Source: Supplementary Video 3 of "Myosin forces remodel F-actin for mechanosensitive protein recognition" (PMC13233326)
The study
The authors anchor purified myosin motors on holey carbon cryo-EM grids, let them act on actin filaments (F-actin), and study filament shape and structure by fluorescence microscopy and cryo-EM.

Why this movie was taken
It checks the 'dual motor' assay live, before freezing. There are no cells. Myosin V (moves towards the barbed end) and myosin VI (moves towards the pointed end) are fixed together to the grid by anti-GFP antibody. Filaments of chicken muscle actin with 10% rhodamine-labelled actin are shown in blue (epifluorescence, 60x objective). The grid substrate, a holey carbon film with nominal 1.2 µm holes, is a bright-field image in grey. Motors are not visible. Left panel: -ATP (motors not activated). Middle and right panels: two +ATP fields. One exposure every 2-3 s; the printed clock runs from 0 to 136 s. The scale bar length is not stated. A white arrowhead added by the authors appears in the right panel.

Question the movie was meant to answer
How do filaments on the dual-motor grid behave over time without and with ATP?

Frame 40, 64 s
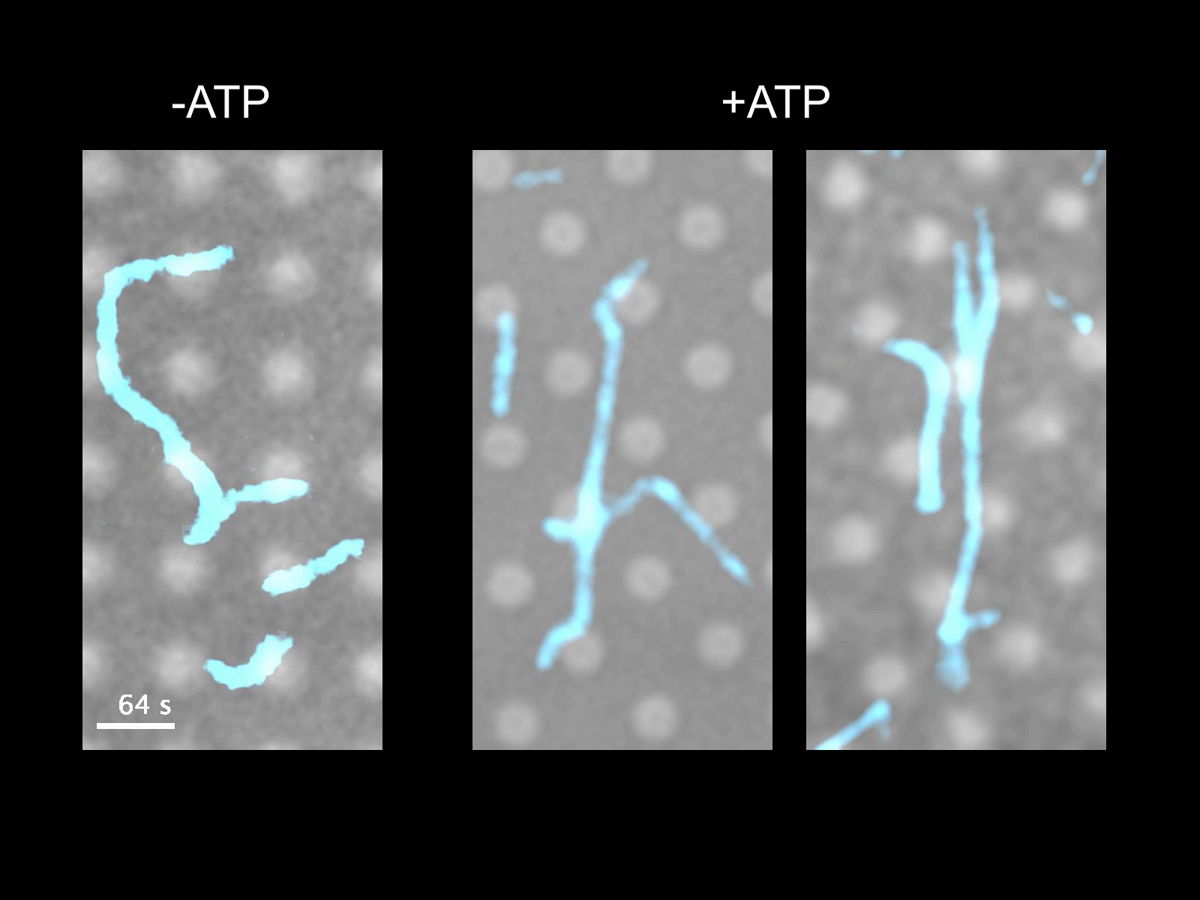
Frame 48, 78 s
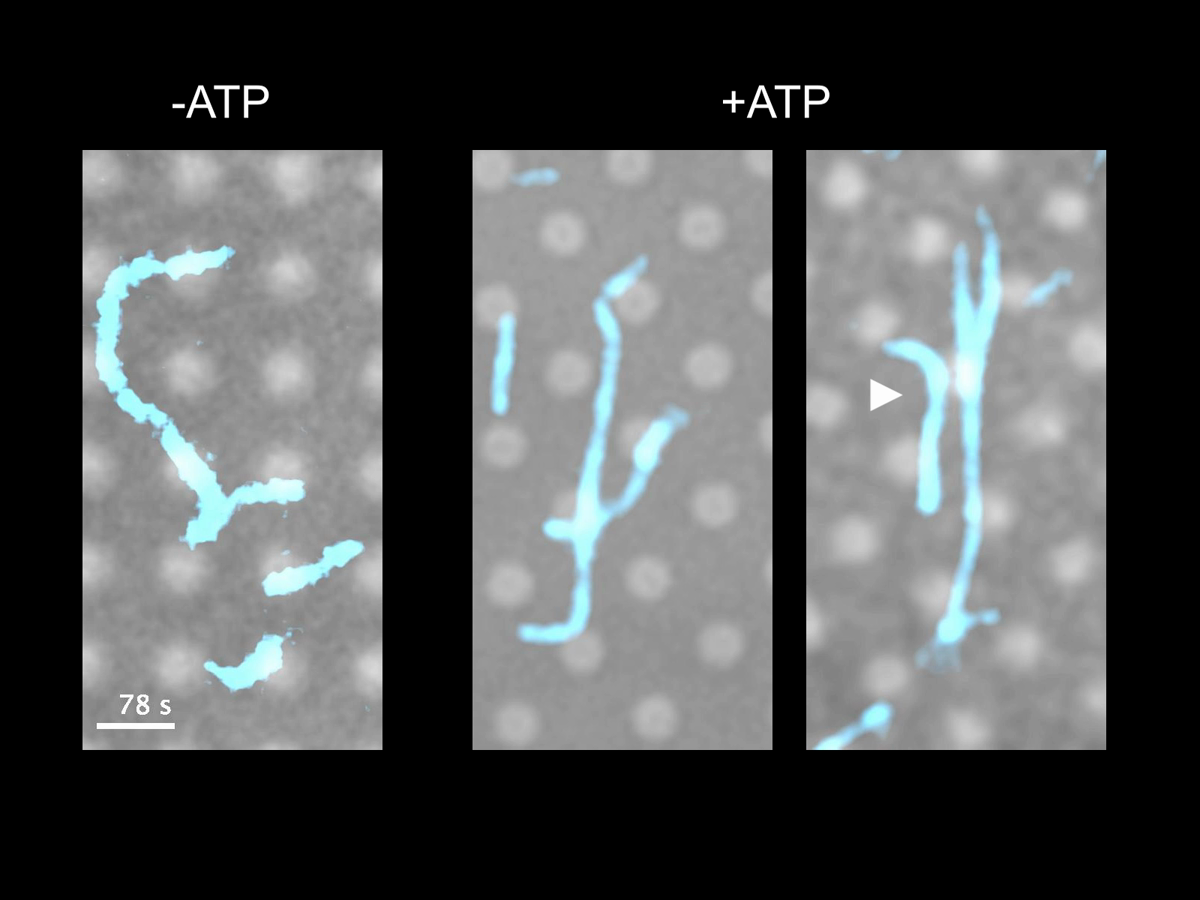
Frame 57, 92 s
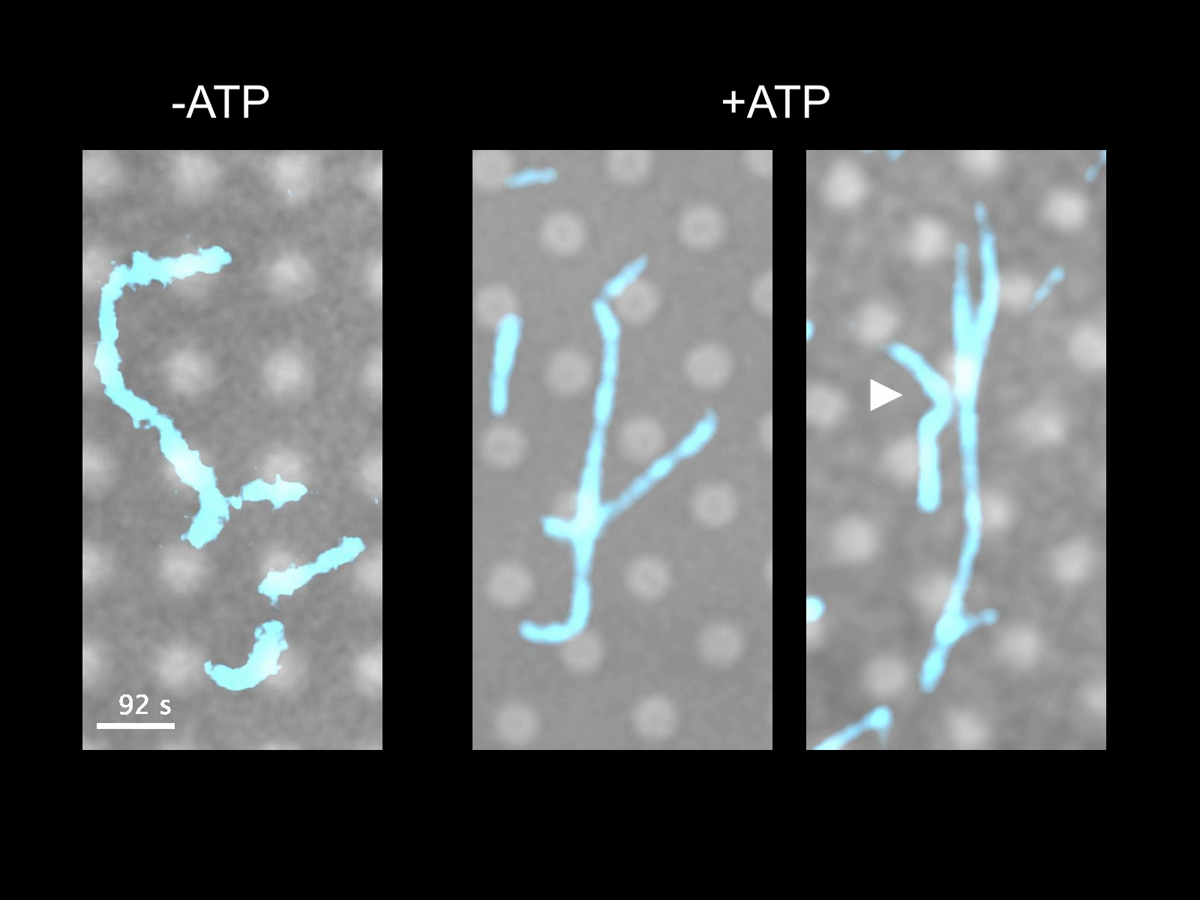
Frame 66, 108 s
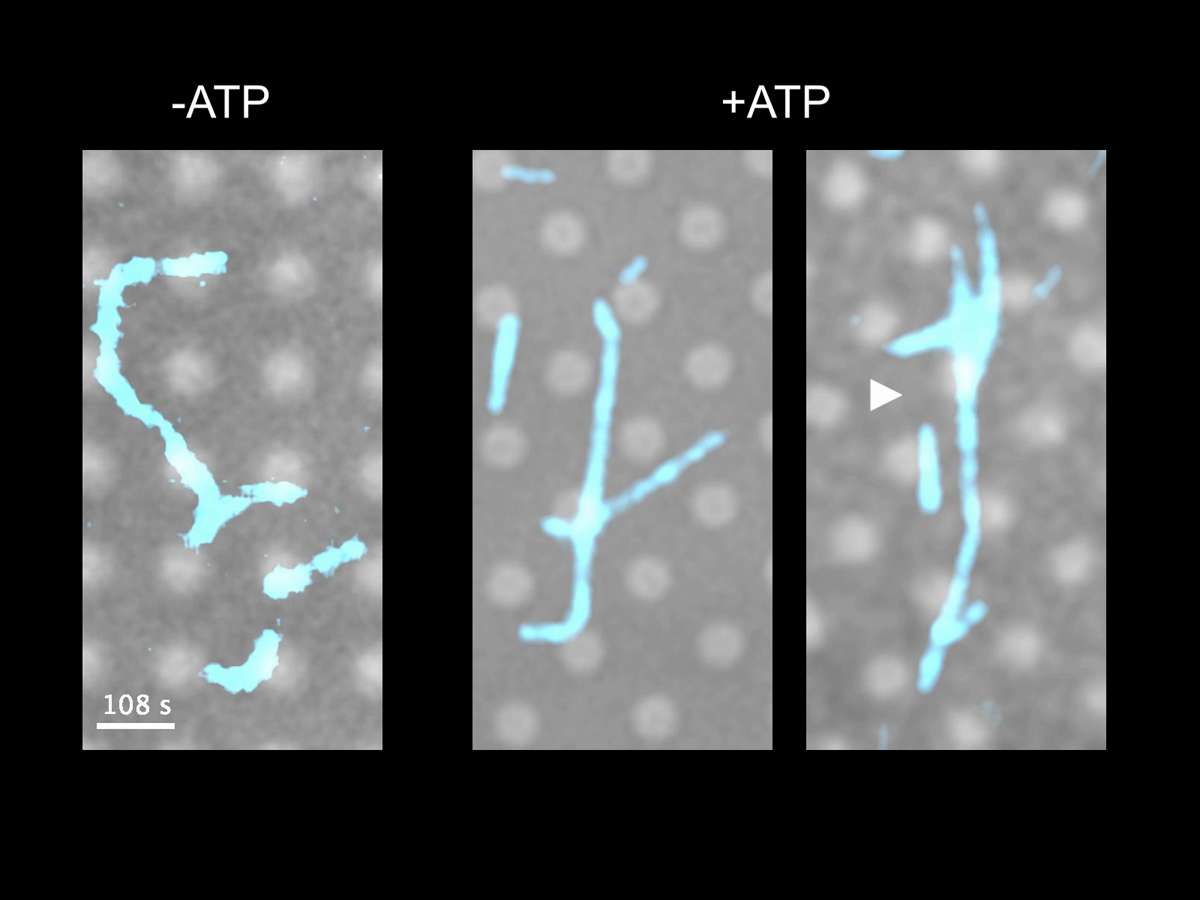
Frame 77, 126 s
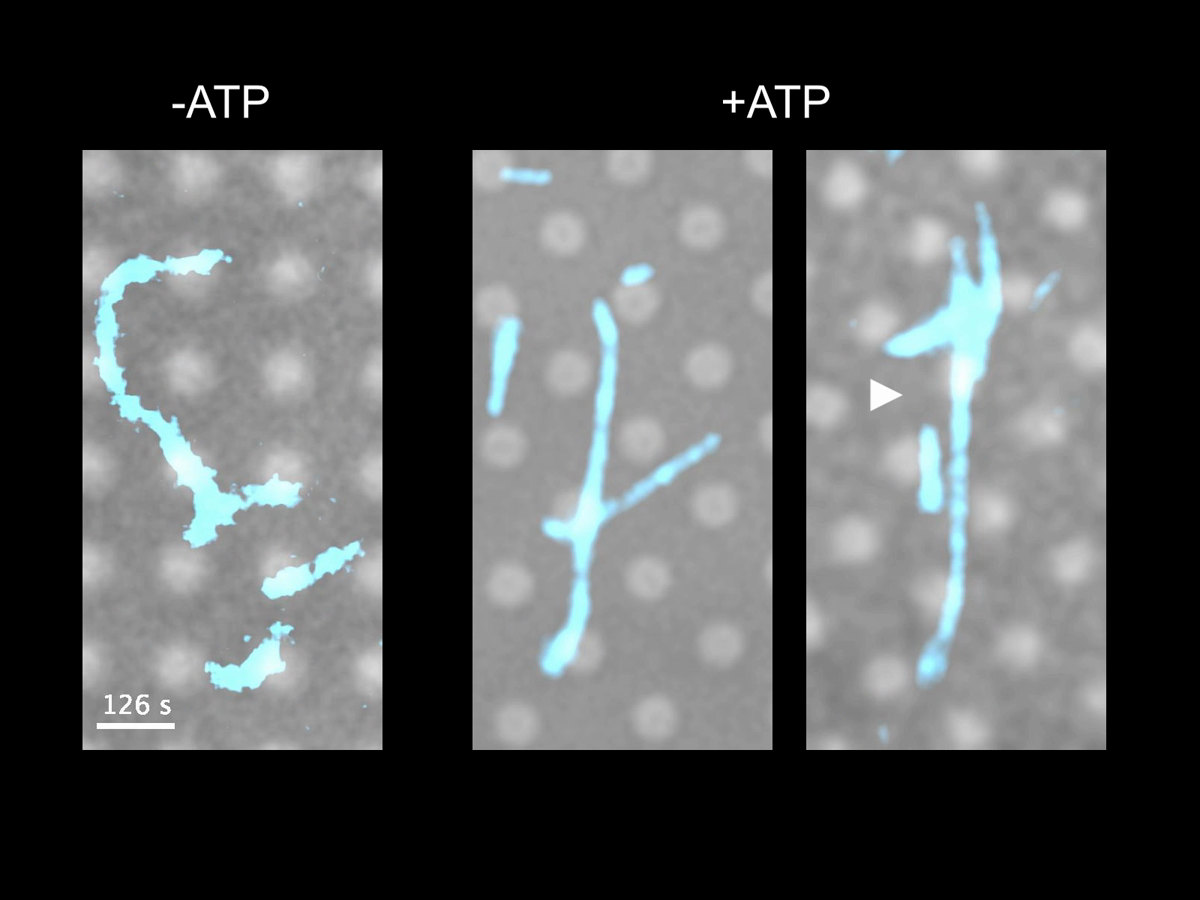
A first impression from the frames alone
The cut seems to lie at the lower knee of the zigzag, not at its most obvious vertex, with no visible length lost. Seen: at 92 s the kinked filament has two bends, a vertex next to the long strand and a second knee lower down. At 96 s the held lower piece begins about where the knee was, clearly below the vertex. By eye, the upper piece seen across the junction at 100 s is about as long as the old upper limb plus the short segment from vertex to knee. Inference: the lengths balance for one cut at the knee, which argues against a lost segment or depolymerisation. The knee is next to a hole and probably near the first firm grip, so failure may occur where bending meets a clamp.

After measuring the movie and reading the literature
Actin strand broke at its gentler second bend
In one of five breaks examined, an actin strand bent into a zigzag on a motor-coated grid snapped about 0.8 micrometres from its sharpest corner, at a gentler second bend, and the two pieces together were about as long as the original; the other four breaks do not show a common rule.

Three limits come first. Motors are not visible, so a grip on the filament cannot be tested. Brightness is saturated, so one filament cannot be told from a small bundle. And of five breaks examined, only this one lies at a gentler bend beside a held stretch.

On this grid two myosins that walk in opposite directions act on the same actin filaments. In the right-hand field one filament, about 5 µm long, was bent into a zigzag and then came apart; the authors mark it with an arrowhead. The first reader proposed that it broke at the lower, less obvious bend and that nothing was lost.

The pixels support the position. In frames 54-58 the filament had a sharp corner (turn about 70 degrees) and, 0.8 µm further down, a gentler knee (about 26 degrees). In frame 59 it was in two pieces. The lower piece did not move and its new tip sits at the height of the knee at three thresholds. Redrawing the old shape with blur and cutting it everywhere gives a best cut 110-114 pixels from the upper tip; the knee is at 114 and the corner at 85. The upper piece later spans 116-122 pixels, as a knee cut predicts and a corner cut does not. The length balance is looser: depending on the assumed blur the sum is 8 pixels over to 12 under, so a loss up to about 0.3 µm is possible. One exposure (frame 59) gives a shorter upper piece, while it was still moving. Without ATP no lasting break appears.

The reason for the position is untested. A held stretch meeting a moving one is a plausible place for stress to gather, but that limb had swung a few exposures earlier, the last 2 s were not recorded, and a weak point would look the same. Local curvature at knee and corner may also be closer than the angles suggest. Elsewhere, two middle-panel breaks are at or near the sharpest bend, one single-motor filament broke where it was straight, and one on a hairpin at an unclear point.

The paper reports breakage but, in what I opened, does not map it. The nearest known work ties microtubule breaking to pinning rather than curvature alone. What is left as new is one measured actin example. Raw images with the GFP motor channel and many break sites would decide whether it means more.

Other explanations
1. Break at the vertex, then loss or shortening of the vertex-to-knee stub. For: the vertex is the sharpest visible bend; the frame 59 chord (104-113 px) is below the knee prediction. Against: it is still above the vertex prediction (89-99), later frames give 112-127, and the lower tip would be about 30 px higher. About 4%.
2. The shape changed in the unseen 2 s, so the sharpest bend at failure was at the knee. For: the filament reshaped fully in one exposure step earlier (frame 52 to 53). Against: steady zigzag in frames 54-58. About 30%; keeps the break position, removes the contrast.
3. Pre-existing weak point (annealing joint, labelling defect, photodamage). No test in these pixels. About 25%.
4. Two overlapping filaments or a bundle parting. For: saturated display; the lower piece tapers from 24-26 px near the bottom to 18 px near the top. Against: limb width similar before and after; lengths balance without overlap. About 10%.
5. Display artefact or drift. Against: the lower piece and far upper tip stay while the middle moves; the gap lasts and is the same at three thresholds. Under 3%.
Items 2-4 compete as reasons for the position and can overlap.

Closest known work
NEAREST: PMC9719553 (opened). Kinesin-driven microtubules: over 95% of breaks follow pinning, high curvature alone rarely breaks them, and extra stress is argued near the pinned tip. Same: a filament driven by surface motors failing near a held part. Differs: microtubules, many events, tip pinning. Left as new: a single actin example at a gentler bend, with the cause untested.
PMC3545444 (opened): myosin filaments buckle and break actin on membranes; uses a cited critical curvature of 5.6 per µm. The passages read do not compare the break site with separate bends.
PMC7948409 (opened): says gliding actin usually breaks at sharp turns; this event is not at the sharpest visible turn, but two other breaks in the same movie are at or near one.
PMC10111394 (opened): review of actin bending; nothing in the passages on break site relative to a clamp.
PMC12056559 (abstract only): simulations of pinned filaments with dynamic clamping; motion, not breaking.
Murrell and Gardel 2012, cited in PMC7948409, did not come up in my search and was not checked.

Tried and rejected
Intensity per length: display saturated. Drift from the grid: zero by construction, still overlay. Automatic extent of the whole upper object: picked up panel edges, redone in windows. Chords after frame 65: right tip merges with the long strand. Skeleton curvature (vertex 2.4-2.8, knee 2.0-2.4 degrees/px, frames 55-58) suggests nearly equal sharpness, against the contrast I draw from limb angles; it is smoothing-limited, so whether the local curvature differs is open. Hole detection near the knee is biased by the filament overlay. Bend-plus-clamp rule: the middle-panel arm fell from 189-204 px to 150-158 px between frames 42 and 43, close to losing only the stretch beyond its bend, i.e. a break at the bend; the upper middle-panel filament broke near its bend; the pointed-end filament broke on a straight stretch. Rule not supported.

